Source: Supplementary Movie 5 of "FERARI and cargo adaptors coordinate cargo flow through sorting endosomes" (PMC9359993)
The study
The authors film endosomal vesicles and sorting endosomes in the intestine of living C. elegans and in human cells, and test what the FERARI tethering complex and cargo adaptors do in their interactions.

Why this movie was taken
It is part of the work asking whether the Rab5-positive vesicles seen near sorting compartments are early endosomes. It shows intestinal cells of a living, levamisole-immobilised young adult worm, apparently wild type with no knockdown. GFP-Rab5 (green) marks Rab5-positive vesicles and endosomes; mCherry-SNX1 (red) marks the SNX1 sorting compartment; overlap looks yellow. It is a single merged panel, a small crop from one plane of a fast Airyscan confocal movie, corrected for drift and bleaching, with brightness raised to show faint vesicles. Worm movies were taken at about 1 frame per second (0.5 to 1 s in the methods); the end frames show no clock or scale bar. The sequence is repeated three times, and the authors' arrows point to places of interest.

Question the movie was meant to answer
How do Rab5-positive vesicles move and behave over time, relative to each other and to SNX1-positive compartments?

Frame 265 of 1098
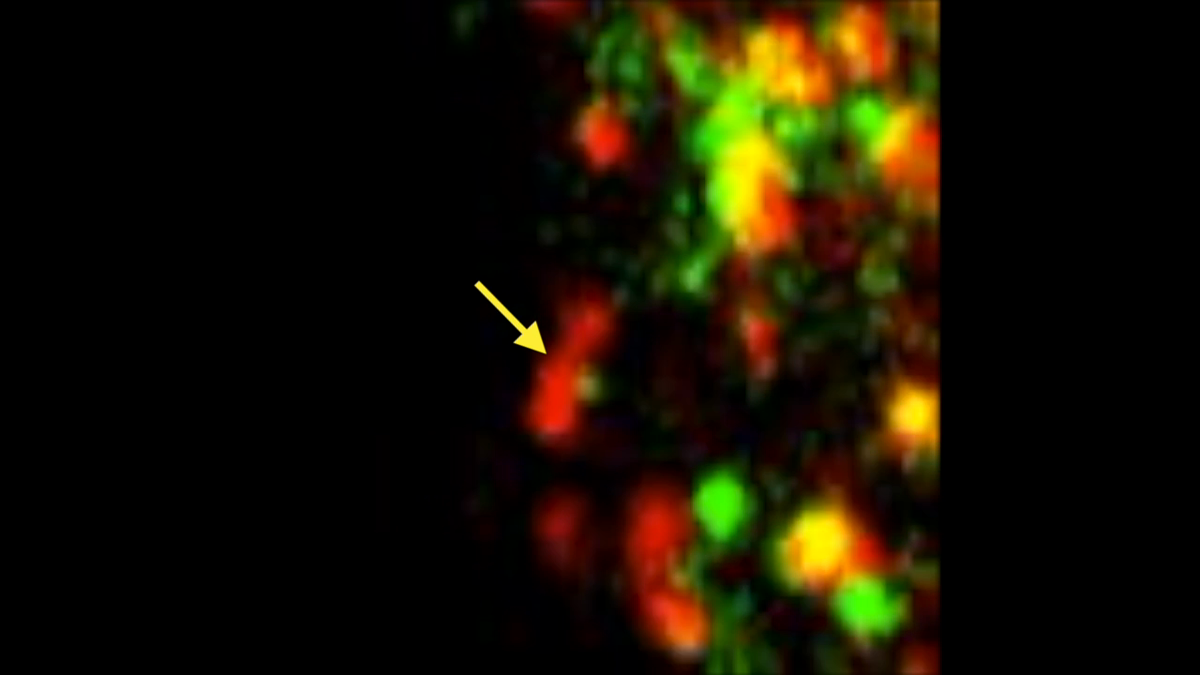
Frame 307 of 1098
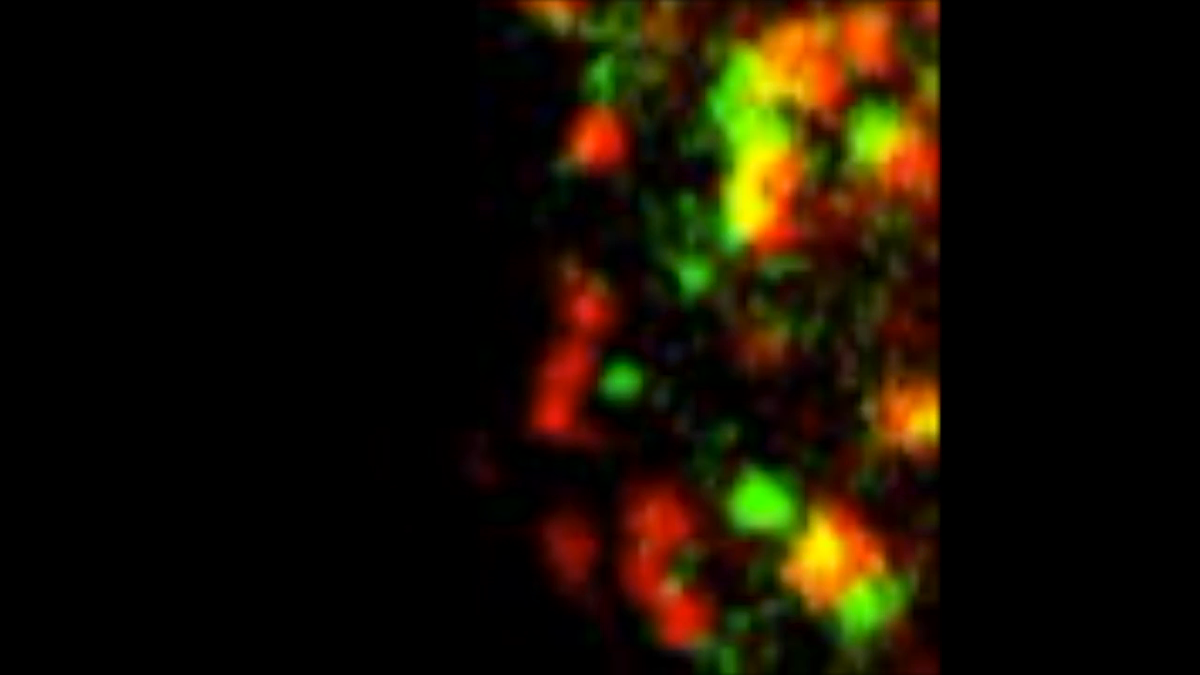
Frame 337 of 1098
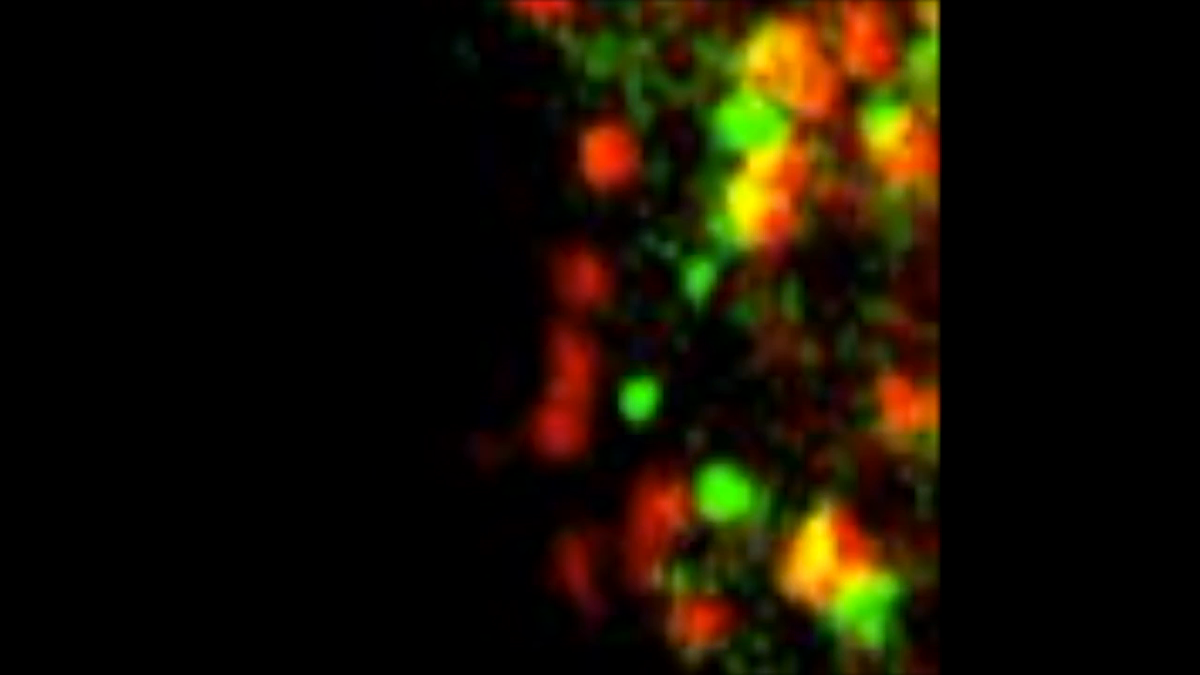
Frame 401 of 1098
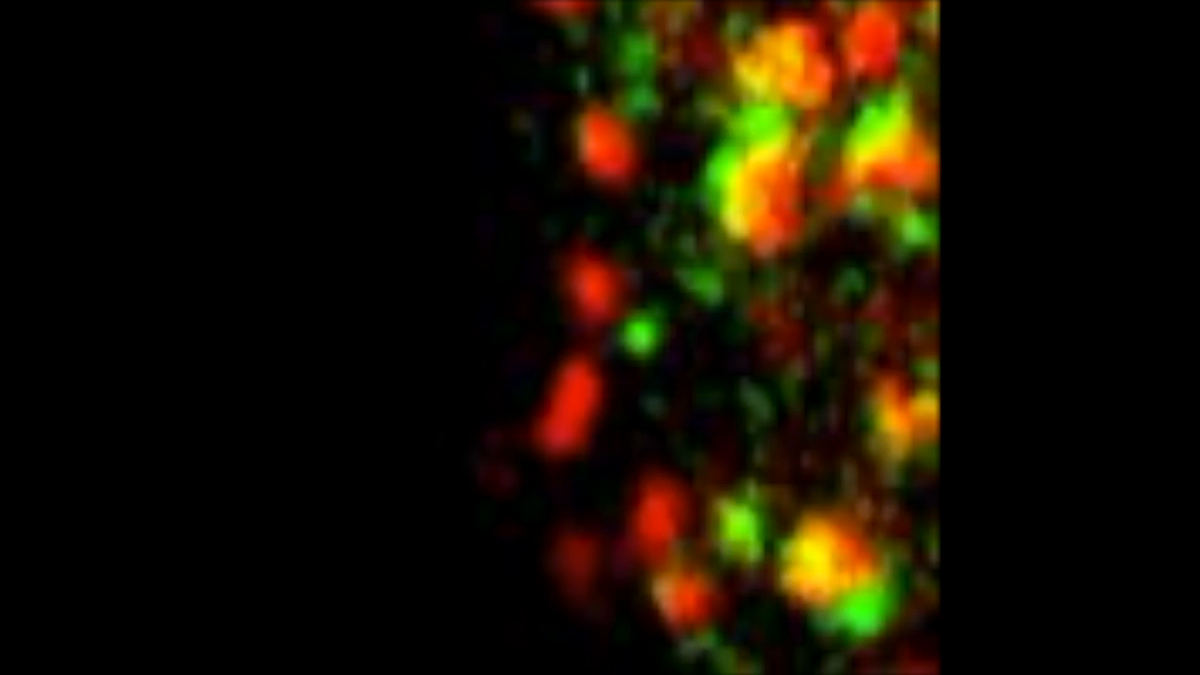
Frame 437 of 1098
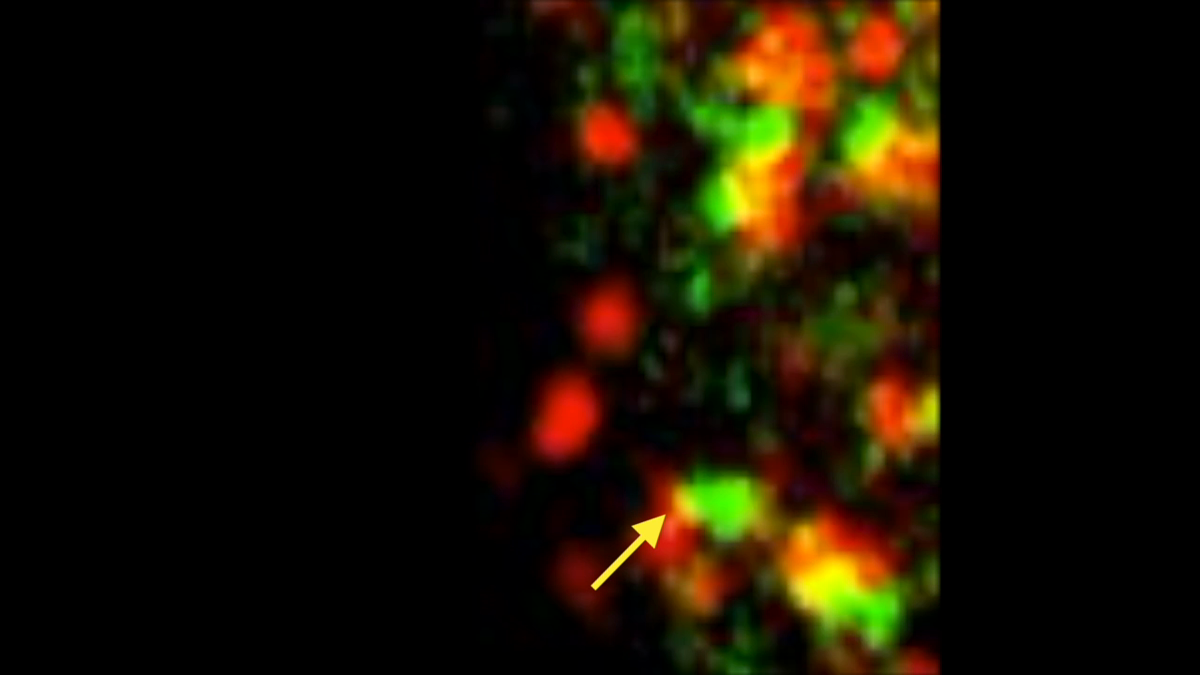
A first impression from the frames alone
One Rab5 vesicle survives long contact with SNX1 membrane, then is probably absorbed at once by a Rab5-rich endosome. Seen: the vesicle presses on and overlaps the border SNX1 pair (253-305), leaves bright, lingers near the gap to about 430, then crosses to the large Rab5 body. At 437 the vesicle is gone and the body has a new lobe; by 447 the lobe has blended in. Known: Rab5 and CORVET promote early-endosome fusion, and FERARI tethers vesicles at SNX1 compartments. Inference: the same vesicle is fusion-competent but is released by SNX1-only membrane, so the partner's identity may decide between release and fusion. The final lobe overlaps SNX1 at the interface, so the true acceptor may be a mixed contact zone. It is one lineage.

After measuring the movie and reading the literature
Small endosome visits one compartment, then joins another
In one vesicle out of one followed, a small Rab5 vesicle stays about 17 seconds against an SNX1 compartment, leaves intact, waits about 40 seconds, then disappears as a lobe appears on a larger Rab5 body; the authors made the movie to show this and printed it in their Figure 2a.

What cannot be shown comes first. The idea that the partner's identity decides between release and fusion rests on one vesicle with one outcome per partner. It needs many vesicles scored by the Rab5 and SNX1 content of the partner, volumes, a content marker, and depletion of CORVET or FERARI. None of this can be done with these movies. Of two other movies opened, neither shows release and later uptake of the same vesicle, and the fusion movie has no SNX1 label.

The events themselves were described correctly. The movie holds 99 distinct images at about one per second, shown three times. A small Rab5 vesicle stays against the SNX1 pair at the cell border for 17 images (frames 257-305), comes away as a compact bright spot, and waits nearby for 41 images. A faint blob at frame 431 is the last trace. At 433 a lobe is seen on the left of the large Rab5 body, and by about 445 it has rounded off. A spot was found in the vesicle's territory in 41 of 41 images before this and in 0 of 25 after.

Fusion is the likeliest reading, but brightness does not prove it. The body gains about one vesicle's worth at first, yet 11% of arbitrary split points show as large a gain as the one that follows, the level has dropped again by the end of the pass, and elongation is common at other times. Docking, or loss from the single plane, remains possible. The lobe also touches SNX1 membrane, and the authors call the acceptor a sorting endosome with both Rab5 and SNX1 domains. That weakens the contrast between an SNX1-only and a Rab5-rich partner.

The sequence is not new. Figure 2a prints this vesicle second by second with the same reading, and counts 53 kiss-and-run and 19 fusing vesicles; the text says the same. The nearest other paper opened, PMC10397212, describes repeated endosome collisions followed by fusion with other markers. The Discussion treats repeated contacts as stepwise cargo transfer and leaves the specificity of fusion and fission open.

A small caution remains. This vesicle is dim in contact and bright after leaving (82, then 157 to 210), whereas the authors read dimming during docking as cargo loss. The SNX1 pair does not brighten at release, so a shared refocus is not seen, but a change in the vesicle's own height could still explain it. It is one vesicle and not a finding.

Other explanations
(a) Docking on, or passing above or below, the body without fusing, or leaving the plane: about 20%. For: body changes not specific. Against: exact timing and no return in 25 images, though return out of plane would be missed. (b) The acceptor is the mixed SNX1/Rab5 contact zone (compatible with fusion): about 25%. For: lobe edge overlaps the SNX1 peak; the paper names an endosome with Rab5 and SNX1 domains. (c) A different vesicle makes the lobe: about 10%, a subset overlapping (a). (d) Outcome set by time, cargo state or chance, not partner: cannot be excluded with 1 vesicle. (e) Splice or repeated-frame artefact: no evidence; 99 evenly timed distinct images in a pass.

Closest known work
PMC9359993 (opened; the source): same vesicle, same events, same reading. PMC10397212 (opened in passages): volume imaging in which one endosome makes several collisions, then fuses; differs in markers (APPL1, EEA1), cell and method, without SNX1 or FERARI. PMC11187117 and PMC4860415 (not opened, abstracts only): CORVET and early endosome tethering or fusion. The first FERARI paper (reference 7 of the source) was not found by search. Left as new: only the untested partner rule.

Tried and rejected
Body gain as proof of fusion: inconclusive (+118, null SD 84, 11% of split points as large; level not kept at images 93-98). Body elongation: not specific (47% of other images). Dimming during docking as in Fig. 5a: not found; slope +1.3 per image, P = 0.10. Two trackers were discarded, one for jumping to another spot, one for clipping at its box edge; a check replaces them. Movie 7 cannot test the partner rule (no SNX1). The earlier statement that the vesicle was not noticed again has been replaced by a measurement.

